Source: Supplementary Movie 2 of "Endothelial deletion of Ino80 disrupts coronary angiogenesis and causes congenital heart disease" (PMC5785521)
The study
The authors ask what the chromatin remodeller Ino80 does in endothelial cells during heart and coronary vessel development. They use mouse conditional knockouts and explants and, for direct tests of cell movement, cultured human endothelial cells.

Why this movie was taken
It is the knockdown half of a scratch-wound assay; Supplementary Movie 1 is the control siRNA half. Primary human umbilical vein endothelial cells (HUVECs) were transfected with siRNA against Ino80. After 48 h the cell layer was scratched to leave a cell-free strip, then imaged on a wide-field microscope. It is a single greyscale transmitted-light view that looks like phase contrast, with no fluorescent marker. The methods give one image every 15 min for 24 h; the printed clock runs from 0 to 22 hr. The scale bar is given as 100 µm (the unit is garbled in the supplement). No label in the frames names the treatment; it is taken from the caption and file order.

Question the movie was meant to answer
How do endothelial cells treated with Ino80 siRNA move after scratching, in speed, direction and contact with neighbours, compared with control cells?

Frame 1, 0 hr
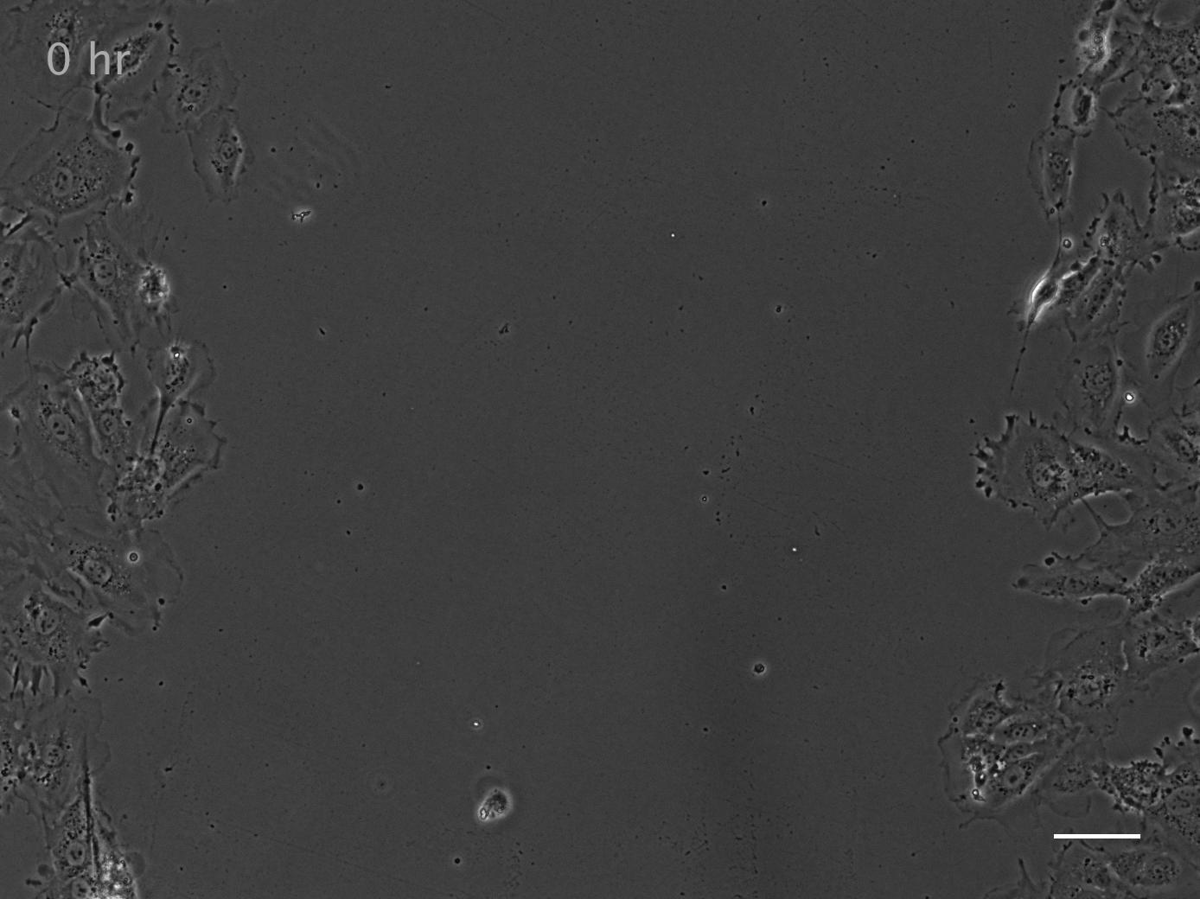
Two facing sheets of human umbilical vein endothelial cells border a strip from which the scratch has removed their neighbours. Endothelial cells normally form a flat monolayer joined by VE-cadherin junctions. In other endothelial scratch assays, losing neighbours on one side lets Rac-driven actin assembly push lamellipodia into the open space, while integrin adhesions provide traction and junctions couple leaders to followers. Ino80 acts a step back, in the nucleus: it repositions nucleosomes, so its loss would probably affect migration through altered gene expression, over the 48 h since transfection. The test is whether these cells still advance fast, straight and together; knockdown itself is not visible here.

At 0 hr the strip is almost empty, roughly 900 µm wide if the bar is 100 µm, with only debris and a rounded, probably detached cell. Most border cells are spread and attached, with visible nuclei and granular cytoplasm. Some already have thin, broad margins, and one carries a fringe of dark, knobby projections facing the gap, which could be ruffles or retraction after scratching. A bright, spindle-shaped cell trails a long thin process, so it is thicker and less spread. Gaps lie between cells behind both edges, so contacts are incomplete from the start; low density, scratch damage or knockdown could explain this.

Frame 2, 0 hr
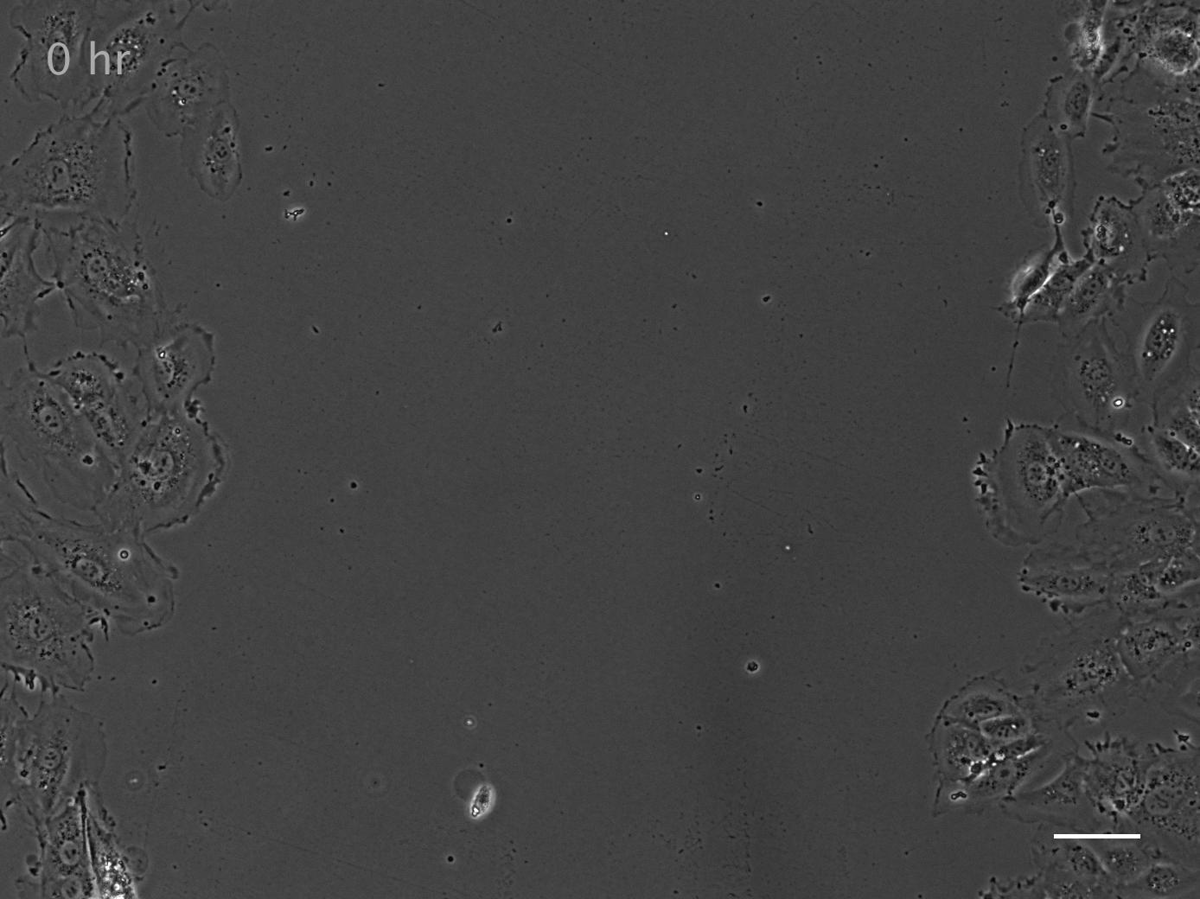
In this first interval, under an hour by the clock, the endothelial cells are re-spreading and reshaping their edges more than migrating. Allowing for a small shift of the whole field, both borders stay close to where they were, with only local gains of about 10 µm.

On one border, a bright, compact cell is no longer distinguishable, probably because it flattened, and the cell that tapered to a thin stalk now has a broad body touching its neighbour. On the other, the spindle-shaped cell is less bright and has spread a thin margin, though it keeps its long process. Below it, the fringed cell keeps some dark knobs, but a smooth, thin sheet now borders part of its edge, and the hole behind it has largely closed. That favours active ruffling over simple retraction, probably with actin-driven lamellipodia forming on fresh adhesions.

So these cells can still protrude and regain contact, at least locally. Directed advance remains untested.

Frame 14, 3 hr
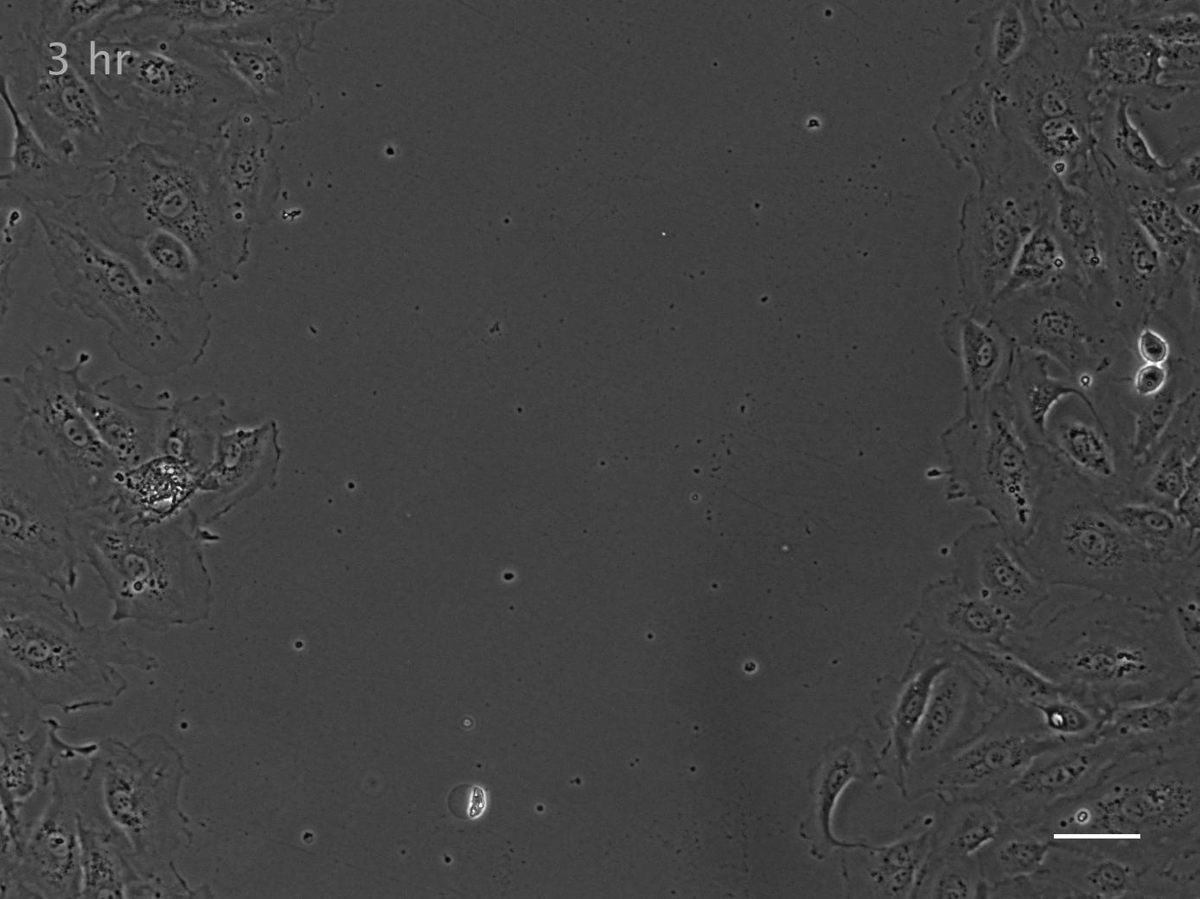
The endothelial cells now migrate as well as spread. Both fronts gain roughly 70 µm in places, and the most advanced cells opposite the granular cluster gain about 140 µm, so Ino80 siRNA has not abolished motility. Closure does look slower: the strip narrows by about 150 µm here, against roughly 250 µm over the same time in the companion control-siRNA movie, although the control sheets also look denser.

Protrusion does not always become advance. The formerly fringed cell throws out a broad lamellipodium after 1 hr, supporting active ruffling, but by 2 hr has withdrawn it to a thin stalk with a dark tip. Probably its new adhesions failed to hold against myosin contraction. Its nucleus still moves forward modestly.

Contacts diverge between sheets. On that side, cells close most holes behind the edge, though a crescent-shaped leader bows away from its neighbours. On the other, the front splits into groups, and one cell abruptly blebs and collapses into a persistent granular mass, perhaps dying. Behind the first edge, three cells contract and become touching pairs, two between 1 and 2 hr and a third at 3 hr. The first two pairs flatten almost at once, so division and respreading are adding cells from early on.

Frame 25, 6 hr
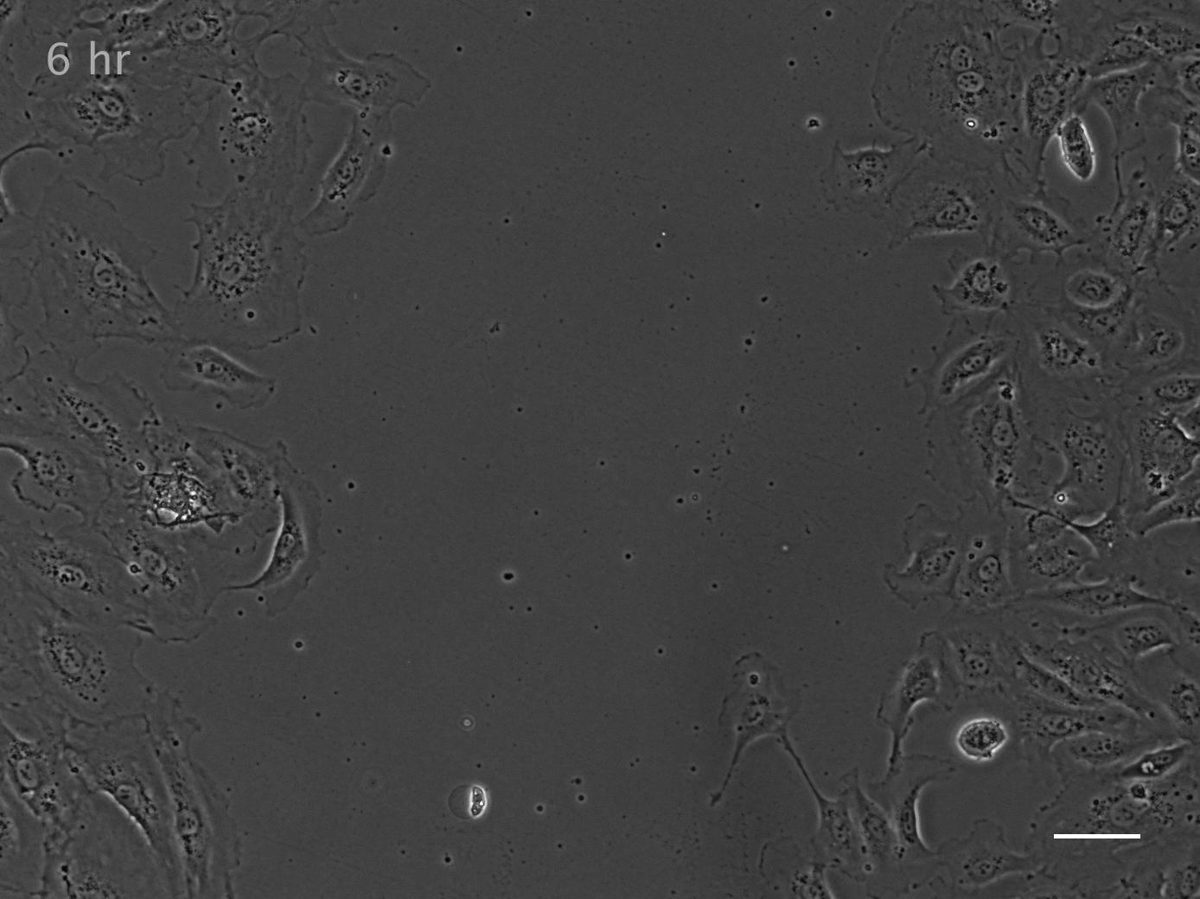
The endothelial cells keep advancing, but increasingly as individuals. The crescent-shaped leader first snaps back about 40 µm toward its sheet, its concave side briefly facing the gap, then fans out and ends roughly 100 µm ahead of where it started, branched and joined to a follower by only a long, thin process. A second leader near the opposite end of that front also gains about 100 µm or more, while the stretch between them barely moves. The other sheet's fastest cells gain about 140 µm, yet gaps open among them.

Several cells become crescents for a time, most with smooth, concave rears facing their neighbours. Probably myosin contraction frees the rear faster than junctions can pull followers along. Control-siRNA cells at a similar clock time also make concave rears, so the shape alone does not report Ino80 loss, but their sheets advance as denser, more continuous fronts. Lower density here could contribute to that difference.

The rounded pair flattens into the layer soon after 3 hr, supporting division. Near 5 hr another cell rounds up and splits into two, so at least some cells still complete mitosis. The granular mass stays put while its neighbours move around it.

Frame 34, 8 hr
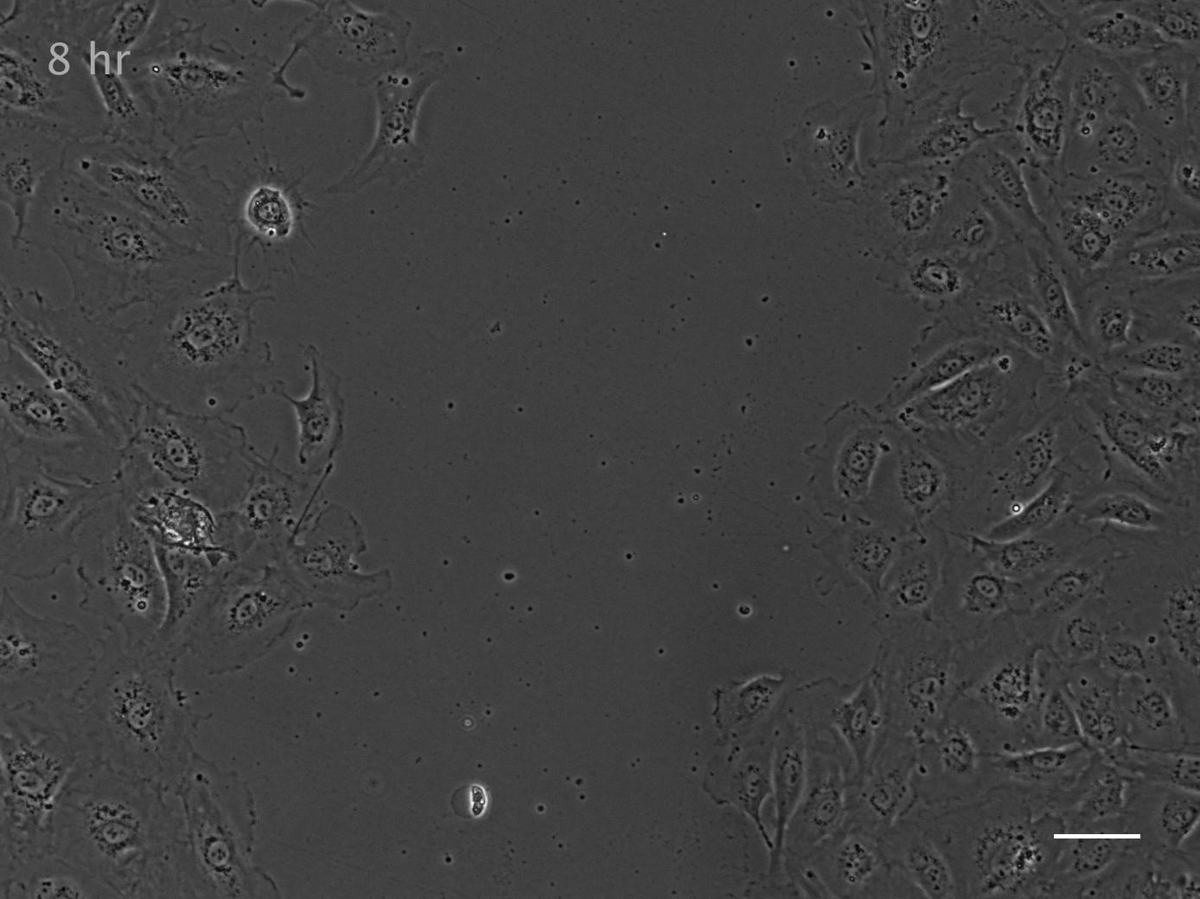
The endothelial cells break and remake contacts while both fronts advance, so coupling looks unstable rather than absent. The branched leader loses its last visible link to its follower soon after 6 hr, then shifts its arms for over an hour with little net advance. Followers close in and reach it, leaving a broad, touching group by 8 hr. Probably its competing protrusions pull in different directions, and neighbours help restore a front and rear.

Farther along that sheet, two edge cells open a smooth-edged hole between them near 7 hr and largely close it within about half an hour. On the opposite front, one cell narrows and moves about 100 µm, mostly late, so speed comes in bursts.

Division is seen directly on the branched leader's side: two cells rounded at 6 hr become touching pairs about 15 min later, and a third rounds and splits soon after 7 hr, all flattening by 8 hr. On the other side, a cell rounds up at 8 hr, held by radiating retraction fibres: probably entering mitosis, though detachment remains possible. Control-siRNA cells near this time also open concave holes, so it is how often contacts fail, not that they fail, that could reflect Ino80 loss.

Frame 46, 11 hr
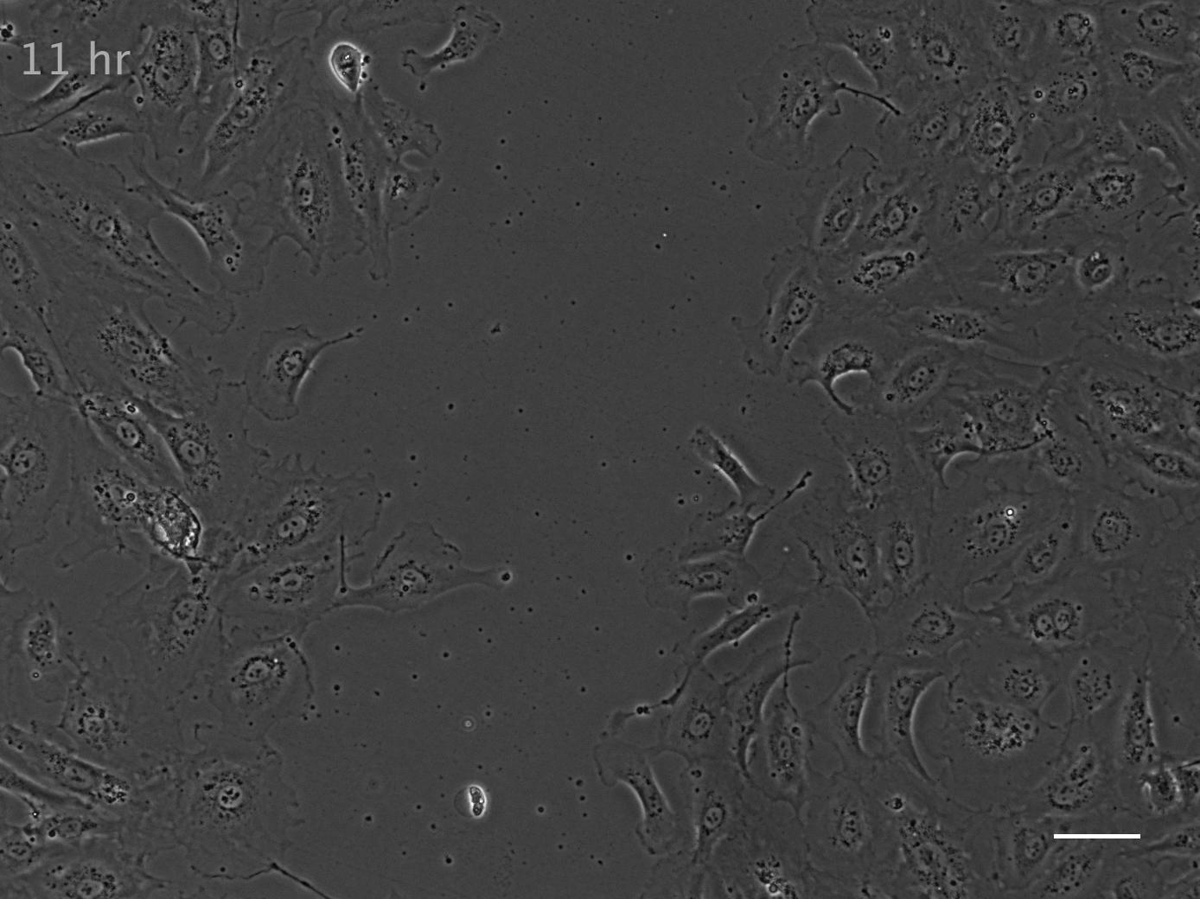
The endothelial cells close about 180 µm of gap in these three hours, at least as fast as before, yet much leader protrusion does not become forward travel. The leader beside the granular mass pulls away within about an hour as a crescent, gaining roughly 100 µm, then stalls. It remakes its arms for over an hour and ends with a long process toward the opposite sheet and a thin link behind. Its detached neighbour repeatedly reshapes and repoints its processes, drifting about 60 µm along the edge rather than across. On the opposite front, the leader of the group that had regrouped by 8 hr also breaks free, then travels roughly 130 µm along the wound but only about 60 µm across it. Probably their Rac-driven fronts relocate without junctions to fix polarity.

That front gains about 140 µm or more in places, as thin, curved cells with gaps among them, and much less elsewhere.

The cell rounded at 8 hr is replaced by a flat pair by 9 hr, supporting mitosis over detachment. Bright doublets mark divisions at both fronts, so some leaders may be new daughters. About 340 µm of gap remains at 11 hr, when the control-siRNA sheets already meet along much of their length, so closure is delayed in this pair of movies.

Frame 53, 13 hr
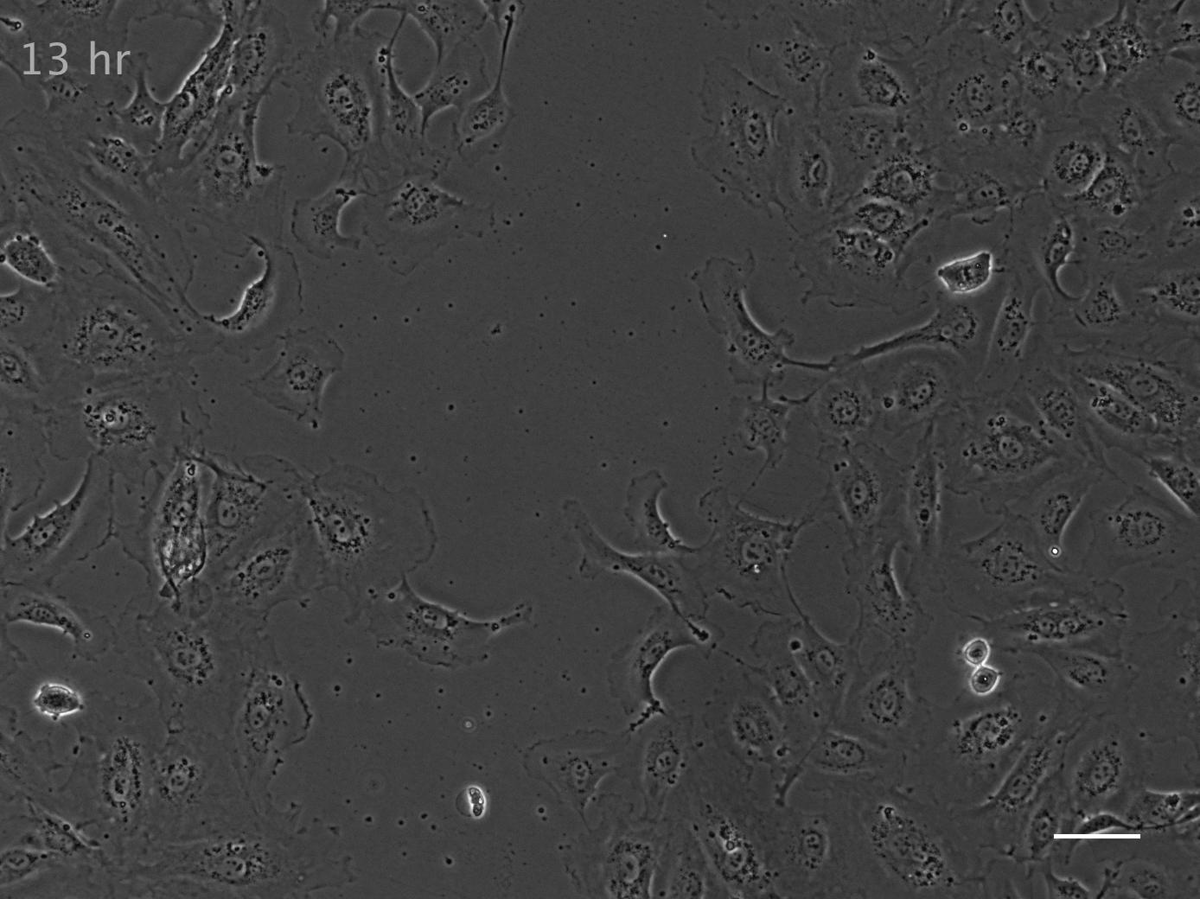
The endothelial cells keep advancing unevenly, and some recruits now come from behind the edge. On the front opposite the granular mass, a follower develops a long, smooth concave rear, pulls away from the sheet and travels roughly 130 µm to the border, briefly opening a large hole. Probably myosin contraction releases its rear while the lamellipodium pulls ahead. Elsewhere on that front, two cells draw apart late but remain joined by a thin strand. Some contact therefore survives strain, though phase contrast cannot show whether VE-cadherin holds it.

On the other front, the long-armed leader gains little, while a follower's broad lamellipodium advances about 70 µm beside it. The lone cell along that edge repeatedly changes shape with almost no net travel, so it lacks persistence more than protrusion.

Behind the edge, one cell rounds up after 12 hr and is two touching spheres by 13 hr, so division continues. The fronts have not met, and control HUVECs remain the needed comparison.

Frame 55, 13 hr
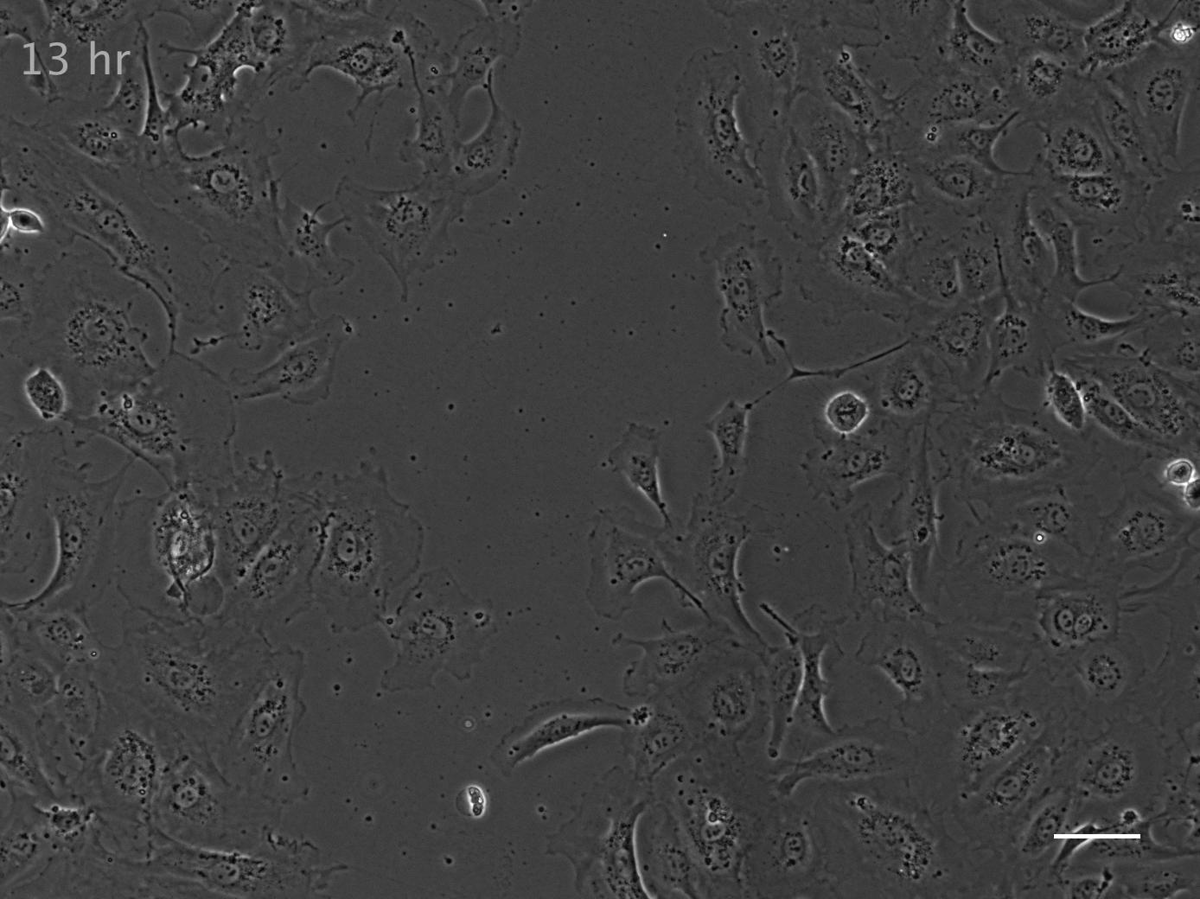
The endothelial cells put more of this sub-hour interval into reshaping and dividing than into closing the gap. The long-armed leader extends its arm slightly farther, then loses it abruptly and ends broader, with its nucleus almost where it began. Probably weak adhesions at the tip yield to contraction. On the opposite front, one forked leader likewise ends as a broad fan, another cell shifts about 60 µm mostly along the edge, and a fan-shaped cell becomes a narrow crescent, reaching perhaps 35 µm farther while its tail stays attached.

The strained strand persists, thinner and branched, now visibly linking three cells: contact outlasts separation without pulling them together.

The earlier pair of spheres flattens into the layer. An angular, bright cell splits into two, which also flatten, and a spread cell near that edge rounds up with a dark internal bar, probably a metaphase plate. Ino80 siRNA therefore has not generally blocked mitosis, although rounding takes these cells briefly out of migration.

